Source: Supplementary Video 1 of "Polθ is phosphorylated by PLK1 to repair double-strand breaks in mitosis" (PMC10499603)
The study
The authors ask when in the cell cycle Polθ is recruited to DNA damage, how this recruitment is controlled, and how it depends on homologous recombination (HR), by comparing wild-type cells with cells lacking the HR gene BRCA2.

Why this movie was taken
It is one of the live recordings of wild-type (HR-proficient) cells. These are human RPE-1 retinal epithelial cells (TP53 and POLQ knocked out) expressing GFP-Polθ (green) and mCherry-PCNA (red). PCNA is a replication protein whose changing nuclear pattern is used to read the cell cycle phase. Cells were treated with aphidicolin, which causes replication stress; the methods give 1.6 µM for 24 h, removed 3 h before filming, unless stated otherwise. Single panel, merged colours, spinning disk confocal, 40× objective, one frame every 10 min. Elapsed time (0 to 910 min) and the authors' cell cycle phase label are printed on the frames. Scale bar probably 5 µm (the paper's default; not stated for this movie).

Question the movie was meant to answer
Does GFP-Polθ form foci in the nucleus of these cells, and if so, in which cell cycle phase, as judged by the PCNA pattern?

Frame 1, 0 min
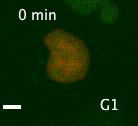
The nucleus is in G1, with neither its replication machinery nor Polθ visibly gathered at DNA. PCNA is the sliding clamp that tethers polymerases to their template; in S phase it is loaded at forks and clusters into replication foci, whereas here it is spread through the nucleoplasm with only vague unevenness, which fits the authors' G1 label. GFP-Polθ is also nuclear and diffuse, with no distinct focus, so most of it is probably freely mobile, although compression could hide small, faint foci.

Polθ is known from other work to join resected DNA ends by pairing short microhomologies, an error-prone route. HR instead uses BRCA2 to load RAD51 and copy an intact sister, so it needs replicated DNA. These cells have BRCA2 but lack endogenous Polθ, making the tagged protein their only source. Aphidicolin inhibits the replicative polymerases, stalling forks and potentially leaving breaks or under-replicated DNA that persist after washout. This cell may carry damage from an earlier cycle, but nothing here shows it.

The experiment asks whether Polθ condenses into foci as this cell progresses, and in which phase. The neighbouring nuclei show GFP-Polθ but little PCNA signal, so their phase cannot be read.

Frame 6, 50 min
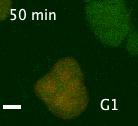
The cell stays in G1 over these 50 minutes, and Polθ still does not gather at DNA. PCNA remains broadly nucleoplasmic, with soft patches but none of the sharp puncta expected of clamps clustered at active forks. GFP-Polθ stays diffuse too. If this cell carries lesions from the aphidicolin, they are not holding enough Polθ to form a visible focus, perhaps because end resection is limited in G1. A central region poorer in PCNA recurs and is probably a nucleolus.

The nucleus does change shape: its deep notch gradually opens into a shallow concavity, leaving a blunt, three-lobed outline. Cytoskeletal forces acting on a deformable lamina as the cell moves or spreads probably cause this, and nothing ties it to repair. Signal is lost everywhere at 30 min, neighbours included, so that is an acquisition gap. PCNA looks somewhat weaker relative to Polθ afterwards, but bleaching or focus could explain that.

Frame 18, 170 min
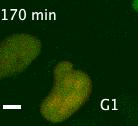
The cell is still in G1 two hours later, and Polθ has still not been drawn into foci, although more of it is now in the nucleus. PCNA keeps its broad, patchy nucleoplasmic pattern with no lasting puncta, so there is no sign of clustered forks, in line with the authors' label. GFP-Polθ rises by about half between 60 and 170 min, while PCNA holds or rises slightly and the nucleus keeps nearly the same area. Loss of mCherry or simple compaction therefore does not explain the shift. Tagged Polθ is probably accumulating as G1 proceeds, though a nucleus entering the field, which carries both markers, also gains about a fifth in GFP, so a change in focus or depth may contribute. More Polθ would not in itself mean recruitment.

The nucleus keeps deforming, from three-lobed to kidney-shaped. A knob seen at 90 min smooths out, and a sharper, dimmer one is present at 170 min, as expected of a pliable nucleus being squeezed or pulled; its dimness suggests a thinner region.

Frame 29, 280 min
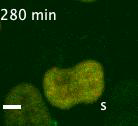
The cell crosses from G1 into S phase, and Polθ does not visibly gather as replication begins. PCNA holds its broad, soft patches until 230 min, then breaks into a finer, more mottled texture at 240 min, which is fully developed from 250 min, when the authors' label switches to S. Clamps being loaded at many small, scattered early-S forks would produce this, although single replication foci are barely resolved and the texture is a little softer at 280 min. Nuclear PCNA also rises as S begins, which fits live RPE-1 cells, where endogenous PCNA increases at S entry (PMC5464964), although this tagged copy may be controlled differently.

GFP-Polθ becomes slightly grainier together with PCNA but forms no distinct focus, so the start of DNA synthesis alone is not enough to concentrate it strongly. Any inherited lesions may lack a suitable substrate, or Polθ's recruitment may still be restrained; the movie cannot distinguish these.

The dim knob is gone by 190 min, so that deformation was reversible. The nucleus then broadens into a two-lobed profile, through flattening, growth or both, and PCNA-poor areas, probably nucleoli, become clearer.

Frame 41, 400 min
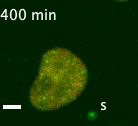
The cell moves deeper into S phase, and Polθ begins to concentrate locally, at sites that last. Nucleoplasmic PCNA becomes more uneven, with stronger patches around clearer, probably nucleolar, gaps by 340 min. This fits clusters of forks firing in different chromatin domains, although individual replication foci remain poorly resolved.

Against the still mostly diffuse GFP-Polθ, a first dot stands out near the tip of the larger lobe at 300-330 min. A second, in the narrower lobe, is clear at 350 min, sharpest at 380 and still traceable, though weaker, at 400, keeping its place while the nucleus bends. A third, on the concave side beside a PCNA-poor gap, recurs in every frame from 360 to 400. Such persistence is not expected of noise, so Polθ is probably being retained at particular chromatin sites. These early dots mostly coincide with PCNA-rich spots, and the fine grain of the two proteins is closely matched; Polθ may be gathering at stressed forks or post-replicative gaps, but compression mixes the markers at this scale. The bright GFP spot outside the nucleus is not a nuclear repair focus.

The nucleus bends into a bean, then broadens again, so its flexibility persists in S phase.

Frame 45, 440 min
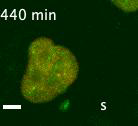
Polθ stays concentrated at the same S-phase sites, which now outlast many frames. The focus in the narrower, lower lobe, already present at 350 min, is followed in every frame to 440 min, while the nucleus drifts and deforms, and it is brightest in this interval at 420 min. Two weaker dots along the concave side also persist from 400 to 440 min. Staying in place for this long argues against noise. Polθ is probably retained at lesions or stalled forks there, though its molecules may be exchanging. Most Polθ stays diffuse.

PCNA remains patchy around PCNA-poor, probably nucleolar, areas, without the large clusters typical of late S, so replication appears to be continuing. PCNA rises only slightly at the lower-lobe focus at 410-420 min, less than when the dot first appeared, so Polθ may be outlasting local synthesis, although compression limits this comparison.

Between 430 and 440 min the nucleus develops a sharp cleft, with a GFP-richer streak leading inward, probably an envelope fold or overlapping lobes rather than repair. The extranuclear GFP body moves up close to the nucleus; its identity is unknown.

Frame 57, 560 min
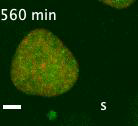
Polθ lets go of its first long-lived site while another takes hold, still in S phase. The focus in the lower lobe stays distinct until 480 min and is only a trace at 490-500, giving it about 130 min in all. The lesion may have been repaired or handed to another pathway such as HR, or the site may have left the focal plane as the nucleus changed shape.

A second site, in the larger lobe, is faint at 440 min, brightest at 460 and weaker at 480. It is dominated by a sharp PCNA spot with some GFP-Polθ signal, unlike the lower focus. Clustered forks or gap-filling synthesis could hold both proteins there, but co-localisation does not show that Polθ is acting on replicating DNA. A third Polθ dot, just inside the straight flank of the larger lobe, is traceable in every frame from 480 to 560 min and is sharpest at 510 and 540, so recruitment continues after the first focus is lost.

PCNA becomes coarser, with a patch beside the PCNA-poor centre at 540-560 min, possibly replication of perinucleolar chromatin, though no clear late-S clusters form. The cleft smooths out by 500 min and the nucleus broadens, through flattening, growth or both, so that fold was reversible.

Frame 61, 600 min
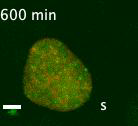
Polθ is held at another lasting site, this time at the nuclear edge, while the cell is still in S phase. A small focus on the flank near the blunt corner, faintly detectable at 540-560 min, is clear from 570 and strong at 590-600, keeping its place on the rim as the nucleus shifts. That persistence favours Polθ held on chromatin near the envelope, perhaps at a stalled or late-replicating fork, although compression blurs how much of the signal is Polθ rather than PCNA. The older dot further along the same flank weakens from 570 min. Other dots, including one near the lower edge at 600 min, cannot yet be followed.

PCNA stays coarse and patchy, with signal recurring near the centre and at the opposite rim. Replication of perinucleolar and peripheral chromatin, typical of mid-to-late S in other cells, would fit, but large late-S clusters are still missing.

The extranuclear GFP body changes shape and moves away from the nucleus, so it is independently mobile, perhaps a cytoplasmic vesicle or aggregate.

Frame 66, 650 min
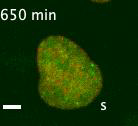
Polθ stays at the nuclear rim while the cell continues through S phase, and more sites join it. The flank focus reappears in every frame from 600 to 650 min and is strongest at 650, so it has been traceable for about 110 min since it first appeared faintly. It keeps its place on the rim as the nucleus drifts and deforms, as expected if Polθ is held on chromatin near the envelope, probably at a lesion or stalled fork that is slow to resolve, although its molecules may be exchanging. A small PCNA rise accompanies it, so a fork or gap-filling synthesis there is possible, but compression can carry brightness from one marker into the other.

A notch forms close to the focus at 630 min and has largely relaxed by 640. Since the focus predates it, that fold did not create the focus, but folding could contribute to the GFP-rich streak extending from it at 650 min; neighbouring Polθ sites are the alternative. A dot near the lower edge can also be followed from 600 to 650 min, and a fainter one in the narrower end from about 620, so Polθ is held at several places at once.

PCNA remains coarse and patchy, still without clear late-S clusters.

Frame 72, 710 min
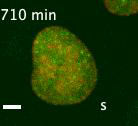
The long-lived Polθ focus at the nuclear rim fades while the cell is still in S phase. It weakens at 660 min, is a faint dot at 670, and can no longer be followed from 680 to 700, so it lasted about 130 min counting its faint start, much like the earlier focus in the lower lobe. Polθ may have been released as the lesion was resolved, or the site may have left the focal plane as the nucleus reshaped. Dots on the same flank at 710 min could be the old site returning or new ones; one frame cannot tell. The dot at the lower edge is also nearly gone at 660.

The spot in the narrower end, present since about 620 min, recurs in every frame from 660 to 690 with both Polθ and PCNA signal. Clamp-bound, ongoing synthesis could lie beside Polθ there, but compression makes the overlap uncertain.

PCNA becomes richer in the interior than near much of the rim, around a clearer, probably nucleolar, gap. This suggests shifting replication domains, still without large late-S clusters. The nucleus broadens and its side concavity nearly flattens by 710 min. The neighbour entering the field also shows bright GFP-Polθ dots, but its phase is unlabelled.

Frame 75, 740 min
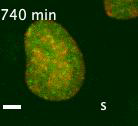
PCNA is drawing into more distinct replication domains as the cell continues through S phase, while Polθ gathers only weakly. From 730 to 740 min the PCNA-rich patches stand out more sharply on both sides of a PCNA-poor gap, probably a nucleolus, and much of the periphery stays poorer in PCNA. This fits perinucleolar and interior chromatin replicating in mid-to-late S, although the patches do not resolve into the large clusters of late S.

The brighter Polθ dot on the old flank at 710 min is still distinct at 720, weak at 730 and gone at 740, so it is a brief event and does not establish that the long-lived focus returned. A different GFP-Polθ dot near the lower edge on the opposite side is traceable from 720 min and sharper at 740, possibly a new recruitment site. Another at the nucleolar gap appears only at 740.

The nucleus shifts and narrows slightly, probably as the cell moves. The neighbour shows PCNA-rich patches at its rim by 730 min, perhaps peripheral replication, but its phase is unlabelled.

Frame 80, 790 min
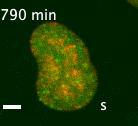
The cell moves toward late S, as its PCNA gathers into fewer, larger clusters, while Polθ is recruited to small sites, one of them beside these domains. A compact PCNA patch next to the probable nucleolus stands out from 760 to 780 min, then softens. Another in the broader lobe strengthens from 770 to 790, and a third is distinct beneath it by 790. Neighbouring late-replicating domains, probably heterochromatin, firing and finishing in turn would explain this. It is the closest approach yet to the large late-S clusters missing until now.

A GFP-Polθ dot beside the PCNA clusters in the broader lobe can be followed from 770 to 790 min, adjacent to PCNA more than coincident with it. Polθ may be held at lesions left near or behind forks. A dot at the lower rim recurs from 750 to about 780. Polθ signal near the opposite lower edge is detectable in every frame from 750 to 790, in line with the dot of 720-740, so that site has probably lasted about an hour. Most Polθ remains diffuse.

The side concavity deepens again, making the nucleus bean-shaped. The neighbour loses its PCNA-rich rim patches by 760 min as it leaves the field, possibly a phase change or focal shift.

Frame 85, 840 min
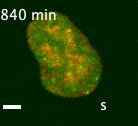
Polθ now gathers at several sites at once that last, while the cell finishes replicating in what looks like mid-to-late S; the authors' label is still S. A focus on the rim of the broader lobe can be followed from 810 to 840 min, and a second, further along the same rim, from 820 to 840. Within that lobe, the dot beside the PCNA clusters recurs at 800, 830 and 840, weak or unclear between, so it may be the site seen since 770. Another, in the PCNA-poor gap, is clear from 800 to 820 and then weak. More lesions or stalled forks may be becoming accessible to Polθ, perhaps where replication is finishing, but focal shifts could also reveal them.

PCNA keeps the same few clusters throughout, so these domains are replicating slowly or neighbouring forks keep firing within them. The compact one in the broader lobe shrinks after 800 min. The rim foci lie away from the main PCNA clusters, but each carries a small PCNA rise of its own, so forks at the nuclear edge could still be holding Polθ there; compression makes that overlap uncertain.

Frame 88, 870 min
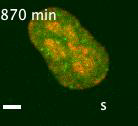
The cell pushes further into late S phase, with PCNA condensing into larger, better separated replication domains while the rim Polθ foci fade. From 850 to 870 min the clamps fill in as broad clusters on both sides of the PCNA-poor gap, and the compact cluster in the broader lobe regains strength, so its earlier shrinkage did not mean replication there had finished. A PCNA patch also recurs on that lobe's rim. Together these fit clustered forks in late-replicating, probably heterochromatic, domains; the label remains S.

Of the two rim Polθ foci, one is weak at 850 min and then lost, while the other can still be followed at 850 and, weaker, at 860 before fading by 870. Release after repair or loss from focus could explain this. Polθ signal instead recurs on the concave flank beside a PCNA cluster, and an elongated patch appears in the broader lobe's PCNA-poor zone at 860-870. The sharp dot in the central gap is seen only at 870, so its persistence is untested.

The nucleus elongates as its concavity becomes shallower.

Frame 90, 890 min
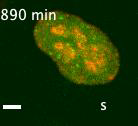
The cell is still replicating its late domains, and Polθ is now held at a site beside one of them. PCNA pulls into tighter clusters by 890 min: the two flanking the PCNA-poor gap and the one in the broader lobe stand out more cleanly, and the patch on that lobe's rim has strengthened. Clamps concentrating at the remaining forks in late-replicating, probably perinucleolar and peripheral heterochromatin would produce this, consistent with the authors' S label.

The GFP-Polθ signal on the concave flank, loosely grouped at 870, becomes a distinct focus at 880 and remains at 890, with a weaker dot at the nearby rim. The main focus lies next to PCNA rather than within it, so Polθ may be retained at a lesion or gap behind forks. By contrast, the sharp central-gap dot is not followed at 880. The elongated patch in the broader lobe turns diffuse, then a small dot appears near there at 890, possibly the same site.

The nucleus turns slightly, and its flank indents again near the focus.

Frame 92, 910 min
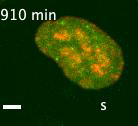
The movie ends with the cell still in S phase, replicating its late domains while Polθ remains at a few small sites. PCNA clusters around the PCNA-poor gap and in the broader lobe persist, and two on the flank side join into a band by 910 min, so forks remain active. S phase has lasted at least 660 min by the authors' label, longer than the 7.2 h averaged by HeLa cells in another live PCNA study (PMC3447815); lingering replication stress may be slowing it.

The main focus on the concave flank weakens at 900 min and is probably lost by 910, while the rim dot beside it sharpens, although nuclear movement makes the two hard to tell apart. Polθ also recurs near the narrower lobe's rim and at the central gap from 890 to 910 min; another rim-side dot is clear only at 910.

Overall, Polθ formed no foci in the G1 recorded here, but weak ones in S despite functional HR, the best of them staying in place for one to two hours. They show no general preference for, or avoidance of, the PCNA clusters. G2 and mitosis were not reached, so recruitment there remains untested in this cell.

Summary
Polθ joins resected DNA ends by an error-prone route, while HR uses BRCA2 and RAD51 to copy an intact sister. PCNA clamps the polymerases to DNA at forks, so its pattern tracks replication. In G1 (0 to 240 min) both proteins stayed spread through the nucleus, without foci, though GFP-Polθ rose. The cell entered S at 240-250 min as PCNA became mottled, and PCNA then coarsened. From about 770 min PCNA collected into fewer, larger domains, strongest toward the end, as expected of late-replicating chromatin.

Most GFP-Polθ remained diffuse, but small dots appeared from about 300 min and became more frequent from 350. One in the lower lobe stayed in place from 350 to about 480 min, one inside the flank from 480 to about 560, and one at the rim from about 540 to 670. Several more lasted tens of minutes to an hour or more up to 910 min. Polθ was probably retained at stalled forks, gaps or breaks, but no damage marker shows this. The nuclear profile more than doubled in area and repeatedly bent and recovered. The movie ended in S.

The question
The movie answers partly. GFP-Polθ formed a few weak S-phase foci, some lasting one to two hours, and none in the G1 recorded. The 0 min frame shows diffuse Polθ in G1; the 400 min frame shows early dots, the 650 min frame the rim focus, and the 910 min frame several dots alongside late-S-like PCNA clusters. No dot in G1 was as strong as the one to four per frame typical of S. That the sites recur far longer than chance predicts makes them real, but they are faint: in the authors' companion recordings, foci in G1 daughters after mitosis stand two to four times higher above the nucleoplasm, and S-phase nuclei there show almost none. Display scaling differs between movies, and the authors might not score these dots. Those bright foci fade over hours after mitosis, so this late stretch of G1 could have missed an earlier set. G2 and mitosis, where Polθ-mediated joining after aphidicolin increases in other cells (PMC11541566), were not reached, and one wild-type cell cannot show the effect of losing BRCA2.

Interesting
1. The strongest Polθ dots favoured the nuclear rim: about a third lay in an outer shell holding a fifth of the area. Their relation to PCNA changed: early-S dots sat on PCNA-rich spots, late-S dots were indifferent to clusters, and one at 880-890 min was clearly beside them. Polθ may stay at lesions after forks move on. Confidence is low to moderate, because compression mixes the markers and few independent sites were seen. Super-resolution imaging with EdU, RPA and γH2AX, compared with randomised positions, would test this.

2. S phase lasted at least 660 min, longer than the 7.2 h averaged by HeLa cells in another live PCNA study (PMC3447815). Lingering aphidicolin damage, checkpoint signalling or imaging light could slow replication. The duration is fairly certain, the cause is not. Untreated and unimaged controls, DNA fibre assays and ATR inhibition would separate these.

3. A mobile extranuclear GFP body, without evident PCNA, is clear at 400 min. It may be a vesicle, a Polθ aggregate or, less likely, a micronucleus left by replication stress. Its existence is certain, its identity unknown. A DNA dye with lamin, cGAS and lysosome markers would identify it, and a GFP-only control would show whether Polθ matters.

